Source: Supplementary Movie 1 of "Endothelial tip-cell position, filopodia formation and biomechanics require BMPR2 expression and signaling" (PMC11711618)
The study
The authors alter BMPR2, a type II receptor for bone morphogenetic proteins (BMPs), in cultured human endothelial cells and zebrafish embryos, and examine filopodia, migration, cell mechanics and vessel sprouting.

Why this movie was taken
It accompanies the introduction's discussion of the Rho/ROCK pathway and actomyosin contractility. Primary human umbilical vein endothelial cells (HUVECs) express BMPR2-GFP (white), a fluorescently tagged receptor. Filopodia are the thin protrusions at the cell edge. Two panels show the same field side by side: left ("BMP6"), the first 2.5 min, with the ligand BMP6; right ("ROCK inhibition"), the period after 5 µM Y-27632, a ROCK inhibitor, was added at the microscope at 2.5 min. Total imaging was about 5 min, and the panels play together, so they are consecutive periods and not simultaneous recordings. The frame interval, the BMP6 dose and the length of the scale bar (lower left) are not given; no clock is printed.

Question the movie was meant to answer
How do filopodia at the edge of the endothelial cell behave with BMP6, and does their behaviour differ after ROCK is inhibited?

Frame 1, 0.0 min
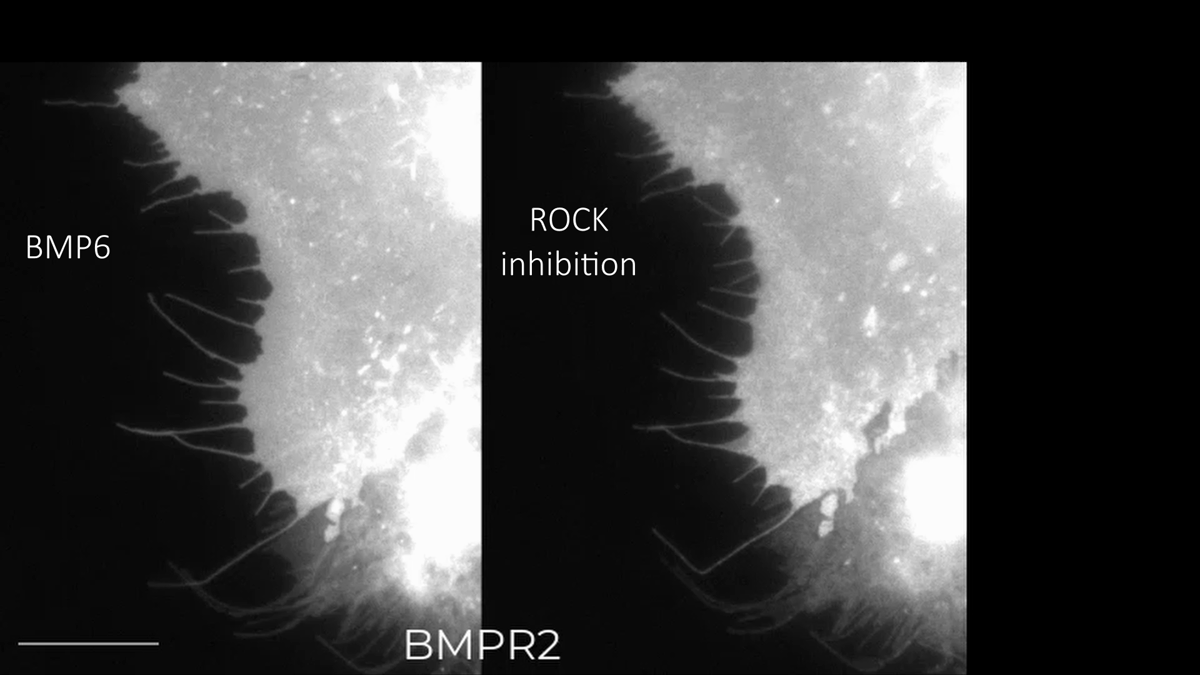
The filopodia here are slender membrane fingers, each normally held out by a bundle of parallel actin filaments. Their length reflects a balance: actin assembles at the tip, while retrograde flow, partly driven by myosin II, pulls the bundle back. RhoA-activated ROCK raises myosin activity by phosphorylating its light chain and restraining myosin phosphatase, and it also limits cofilin through LIM kinase. Y-27632 should therefore lower contractility, and the experiment asks whether protrusion and retraction change as a result.

BMPR2-GFP reports receptor, not actin or tension. It coats the plasma membrane and extends along the filopodia, where it could meet BMP6. Bright puncta inside the cell are probably receptor in vesicles, while the saturated regions partly reflect cell thickness.

Under BMP6, the endothelial cell already carries many filopodia along a concave free edge. The membrane bows inward between their bases, which suggests an edge under tension between anchored points. The right panel starts about 2.5 min later, and many filopodia are still recognisable, though some have changed length or angle and a gap has opened near the neighbouring cell. Those differences could have built up during the BMP6 period, so they cannot yet be credited to ROCK inhibition.

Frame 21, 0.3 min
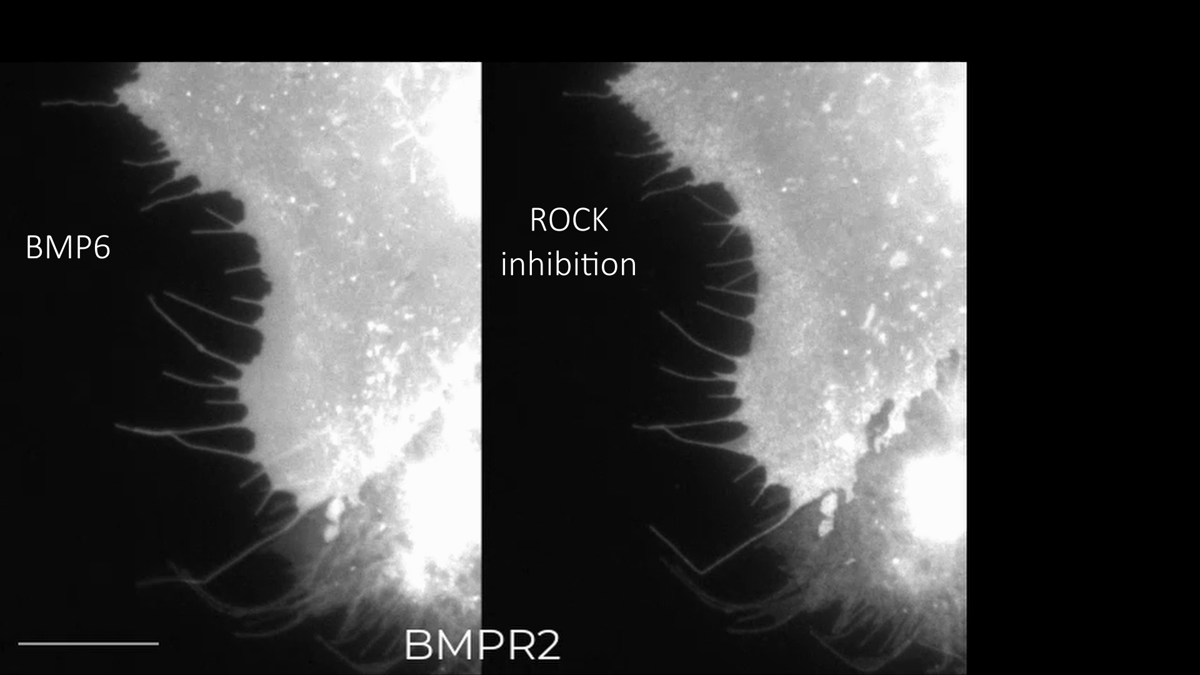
Receptor-carrying compartments inside the cell reorganise within seconds, while most filopodia barely move. Under BMP6, the BMPR2-GFP cluster near the cell-cell border forms elongated, tubule-like structures and then appears as scattered puncta. This supports the earlier reading of the puncta as vesicles: endosomes that tubulate, split and travel along microtubules would behave this way, although movement through focus could contribute. Internal puncta also rearrange in the Y-27632 period, so receptor trafficking evidently continues there. With no unstimulated period shown, it cannot be attributed to BMP6.

In both periods, most filopodia keep their bases and overall shape. A few short ones along the concave edge lengthen slightly, while another under BMP6 shortens a little, suggesting that actin assembly and retrograde flow are nearly balanced. The most active is a long, kinked filopodium near the neighbouring cell under BMP6: its outer arm blurs, then returns about a fifth longer. After Y-27632, a faint oblique filopodium mid-edge extends until its tip touches the shaft next to it. The edge itself neither advances nor collapses, and the gap beside the neighbour widens slightly, partly through sharper focus. Filopodial behaviour therefore does not yet differ clearly between the two conditions; the drug may need longer to act.

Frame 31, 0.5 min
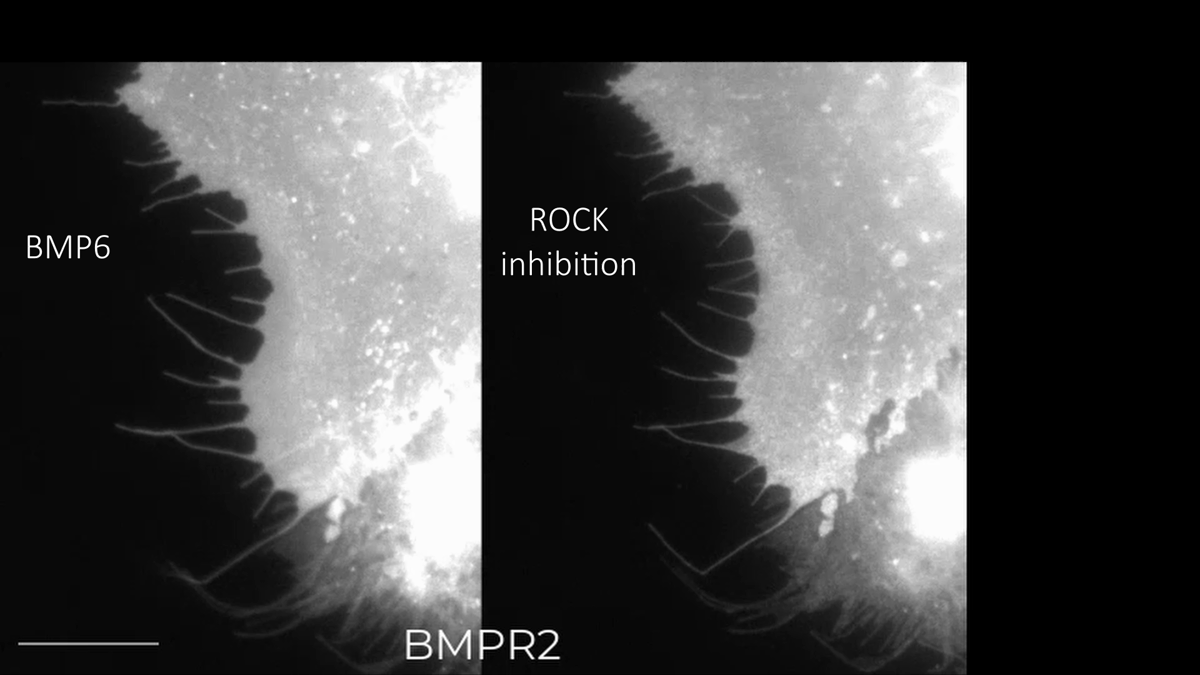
Most of the endothelial cell's filopodia hold their length in both periods, so assembly at their tips still roughly balances retrograde flow. After Y-27632, the concave edge neither relaxes nor spreads, and the gap beside the neighbouring cell stays much the same size. ROCK inhibition therefore has no visible effect yet on protrusion or on the shape of the tensed edge.

The exception is under BMP6: the kinked filopodium loses much of its visible outer arm, while the stretch between the kink and the cell stays in place. The kink lies where this filopodium crosses a curved filopodium of the neighbouring cell, so it may be held by contact with that filopodium or by attachment to the substrate, with a free arm beyond it that can bend or swing out of focus. In the Y-27632 period an arm extends from a similar kink that is clear of the neighbour's filopodium, so substrate attachment or a set bend in the shaft could suffice.

BMPR2-GFP puncta continue to rearrange in both periods, while one larger compartment after ROCK inhibition stays almost still, suggesting that receptor-carrying vesicles differ in mobility. Under BMP6, small openings begin to show in the border with the neighbouring cell.

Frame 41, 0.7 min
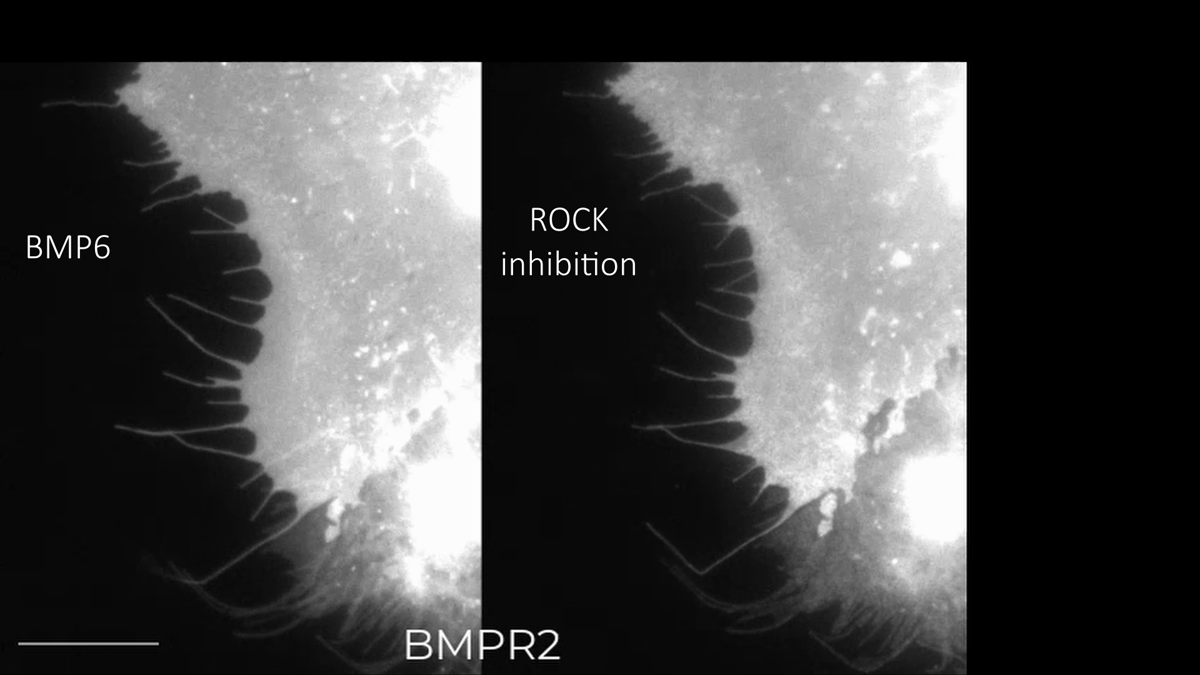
After Y-27632, the endothelial cell's receptor-carrying compartments change much more than its surface does. The large compartment that had seemed nearly immobile stays in place but becomes brighter and less round, while puncta closer to the neighbouring cell reappear as a curved cluster. Endosomes docking or fusing could concentrate BMPR2-GFP this way, but a compartment rising into focus would look similar. Puncta and short tubules also rearrange under BMP6, so this traffic is not specific to ROCK inhibition.

Filopodia in both periods almost all keep their length and base. After ROCK inhibition, the faint oblique filopodium mid-edge stays in contact with its neighbour, whose tip draws back slightly. Under BMP6, the kinked filopodium's outer arm is still visible as a faint smear reaching slightly further out, which favours a swinging, partly out-of-focus arm over steady retraction. The concave edge keeps its shape, so a loss of tension is still not visible.

At the cell-cell border under BMP6, one of the small openings becomes distinct. It is more likely a local parting of the two cells than a change in the whole edge.

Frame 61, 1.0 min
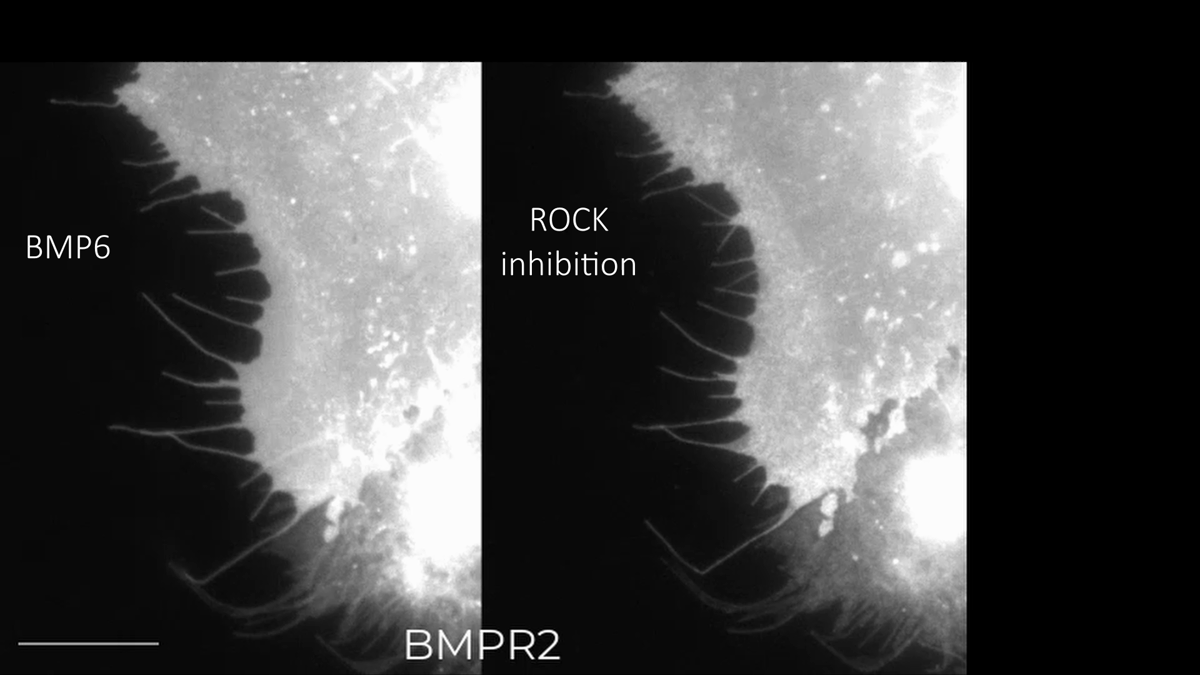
Under BMP6, the kinked filopodium's outer arm swings while its inner stretch stays put: the arm returns to focus pointing outward, about half as long again as at the start, then leaves focus almost completely. The short stub that remains at the kink is the tip of the neighbouring cell's filopodium crossing there. So quick a loss of visible length supports a flexible arm leaving focus rather than disassembly, and its longer return suggests that it also grows. Elsewhere, the outermost filopodium starts to shorten while the forked one and several others lengthen a little, so each filopodium seems to set its own balance of assembly and retrograde flow.

After Y-27632, the kinked filopodium's straight arm has lengthened by nearly a fifth since the start of the period, and a short mid-edge filopodium draws back; the oblique one stays against its neighbour. Protrusion and retraction therefore both continue, and no contractility-dependent change is visible in the concave edge.

The large BMPR2-GFP compartment remains one round body, with two bright puncta now lying to one side of it, as separate carriers would. Under BMP6, the branched cluster near the border separates into puncta, and the opening in that border grows.

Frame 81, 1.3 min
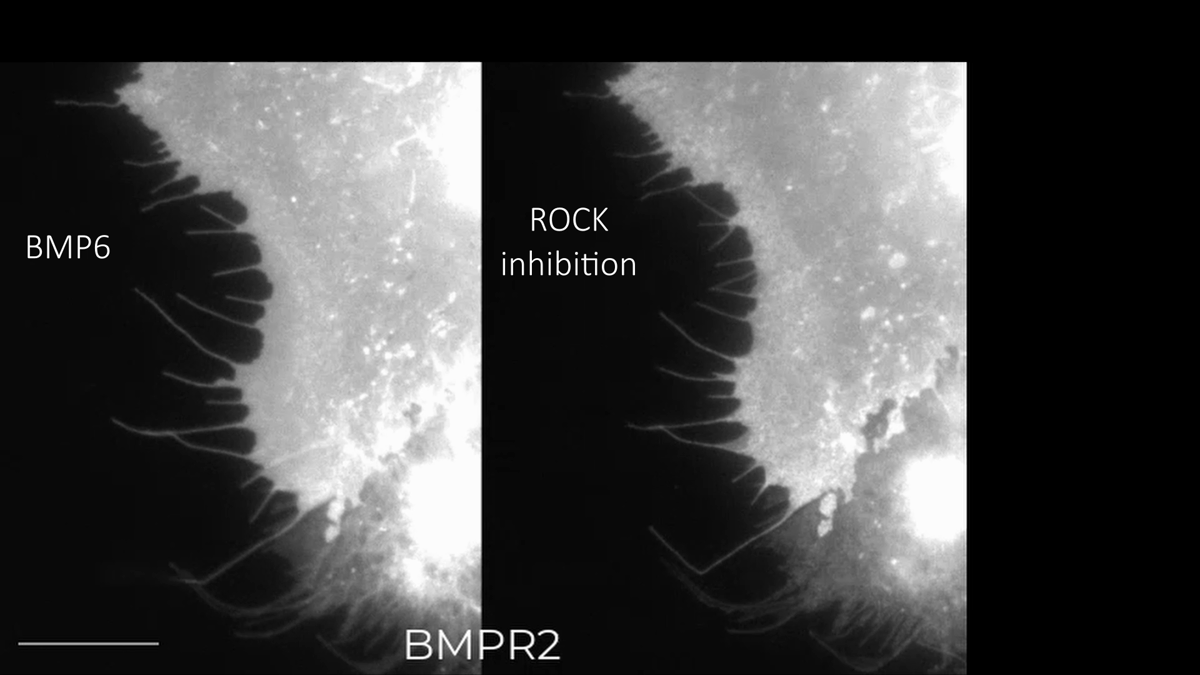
After Y-27632, the endothelial cell still keeps its concave edge and filopodial bases, so either contractility has not fallen enough to show or adhesions hold the edge in shape. A forked filopodium reaches slightly farther out and a short oblique one on the upper part of the edge swings outward. Under BMP6 the long mid-edge filopodium extends by about a tenth, the outermost keeps shortening and the forked one bends.

The kinked filopodium differs more between periods. Under BMP6 its outer arm comes back into focus longer than at any earlier time, then becomes a faint smear while the inner stretch stays put. Swinging alone would not make each return longer, so the arm is probably growing as it pivots. After Y-27632 the arm stays straight but draws back by about a tenth, undoing much of its earlier growth. Reduced contractility could quiet the swinging, but the arm may simply have attached to the substrate; one filopodium cannot decide.

After Y-27632, the large BMPR2-GFP compartment persists as one round body while bright puncta beside it disperse. It looks dimmer, but so does the rest of the cell, so this does not show receptor loss. Under BMP6, the border opening reaches its largest extent so far and a second one begins nearer the free edge.

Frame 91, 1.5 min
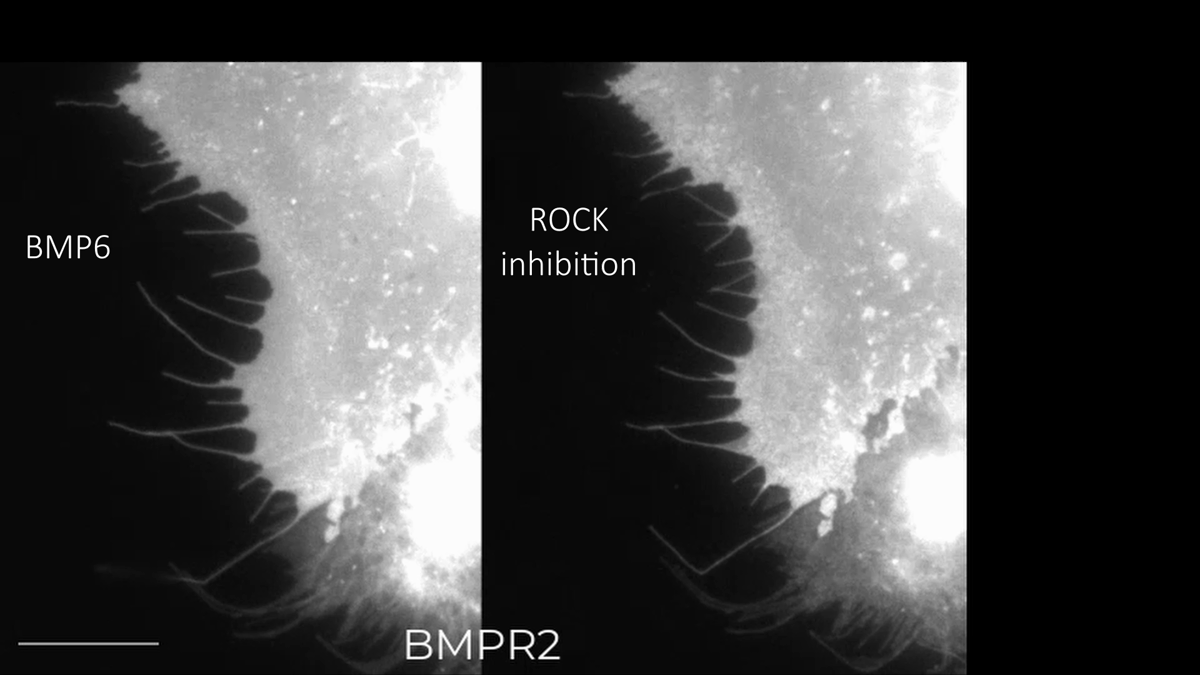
After Y-27632, the endothelial cell's filopodia are almost static: tips and bases along the concave edge hold their places, the oblique filopodium stays against its neighbour's tip, and the kinked one keeps its straight arm. Under BMP6, the long mid-edge filopodium swings slightly at its tip, the forked one reaches marginally farther out, and the kinked one's free arm is still a partly defocused smear beyond its fixed kink. Filopodia thus look somewhat quieter after ROCK inhibition, but tilting dominates this short interval, so it says little about actin assembly or retrograde flow. The unchanged edge still shows no sign of released tension.

Receptor traffic continues in both periods. After Y-27632, the large round BMPR2-GFP compartment keeps its position and brightens again together with the whole cell, so its earlier dimming was an imaging change rather than receptor loss. A second, smaller compartment also stays put while puncta around them rearrange, suggesting that larger endosomes are tethered or slow and small carriers more mobile.

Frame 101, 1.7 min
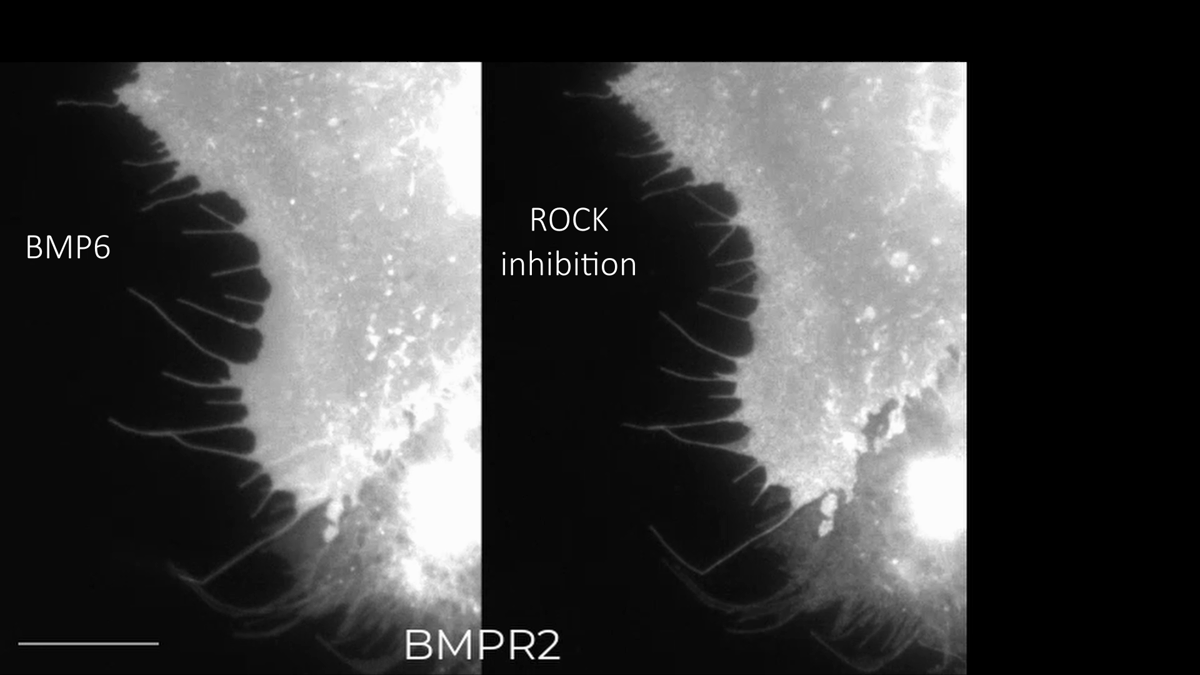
After Y-27632, the endothelial cell's filopodia stay almost as they were: one short filopodium high on the concave edge tilts slightly and the forked one reaches marginally farther out, while bases and edge hold. Under BMP6, the long mid-edge filopodium bends and its tip reaches a little farther from the cell, continuing its earlier outward movement. Its length along the shaft has risen steadily for several images, so net actin assembly is the likelier cause, though settling into focus could add to it. The kinked filopodium's arm fades to a barely visible smear, leaving only the neighbour's crossing tip sharp at the kink; this is an arm leaving focus, not shortening. Motion is still greater under BMP6, but the largest movements are in these two filopodia, so it is weak evidence for an effect of ROCK.

After ROCK inhibition, both larger BMPR2-GFP compartments keep their positions while a bright punctum now sits against the bigger one. A small carrier may be docking, though overlap in depth would look the same. Under BMP6, a long tubule deeper in the cell fades into fragments and puncta near the border regroup, so receptor traffic stays brisk in both periods. The opening in that border narrows to a slit, as if the two cells were closing it again.

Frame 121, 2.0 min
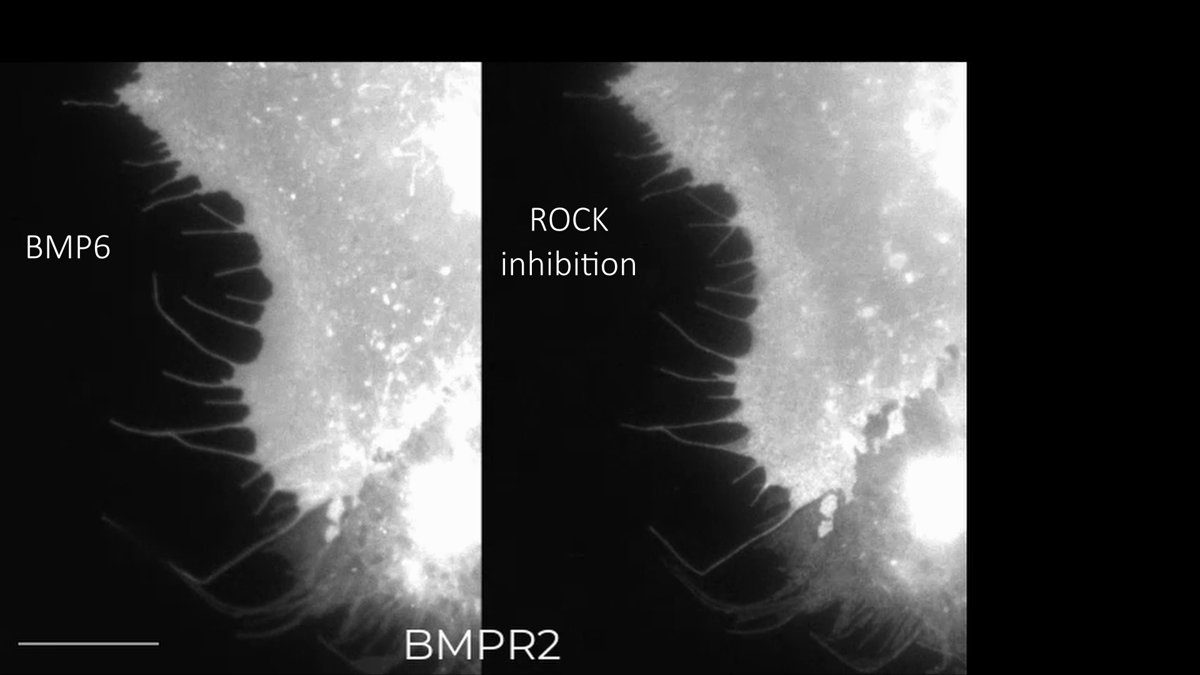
Under BMP6, the endothelial cell's long mid-edge filopodium bends sharply without retracting: its outer quarter folds sideways while its base and inner shaft stay put, and the length along the shaft is about the same. Its actin bundle is probably intact, with a free tip moved by fluid, membrane forces or twisting and buckling of the bundle; actin shafts in filopodia of many cell types do twist and buckle (PMC8960877). Because the earlier gain in length survives the fold, it was probably growth. The kinked filopodium's arm also returns, faintly, longer than before. The outermost filopodium is now about a quarter shorter than at the start.

After Y-27632, the oblique mid-edge filopodium swings away from its neighbour and comes back against it, and a short upper one lengthens. Filopodia can therefore still pivot and grow after ROCK inhibition, although the long ones and the concave edge hardly change.

The punctum that seemed to dock on the large BMPR2-GFP compartment is now separate, so brief contact or overlap fits better than fusion. Under BMP6, the deep tubule is visible again. At the cell-cell border the first opening has closed, while a ragged one nearer the free edge persists, so the border was opening and resealing before ROCK inhibition.

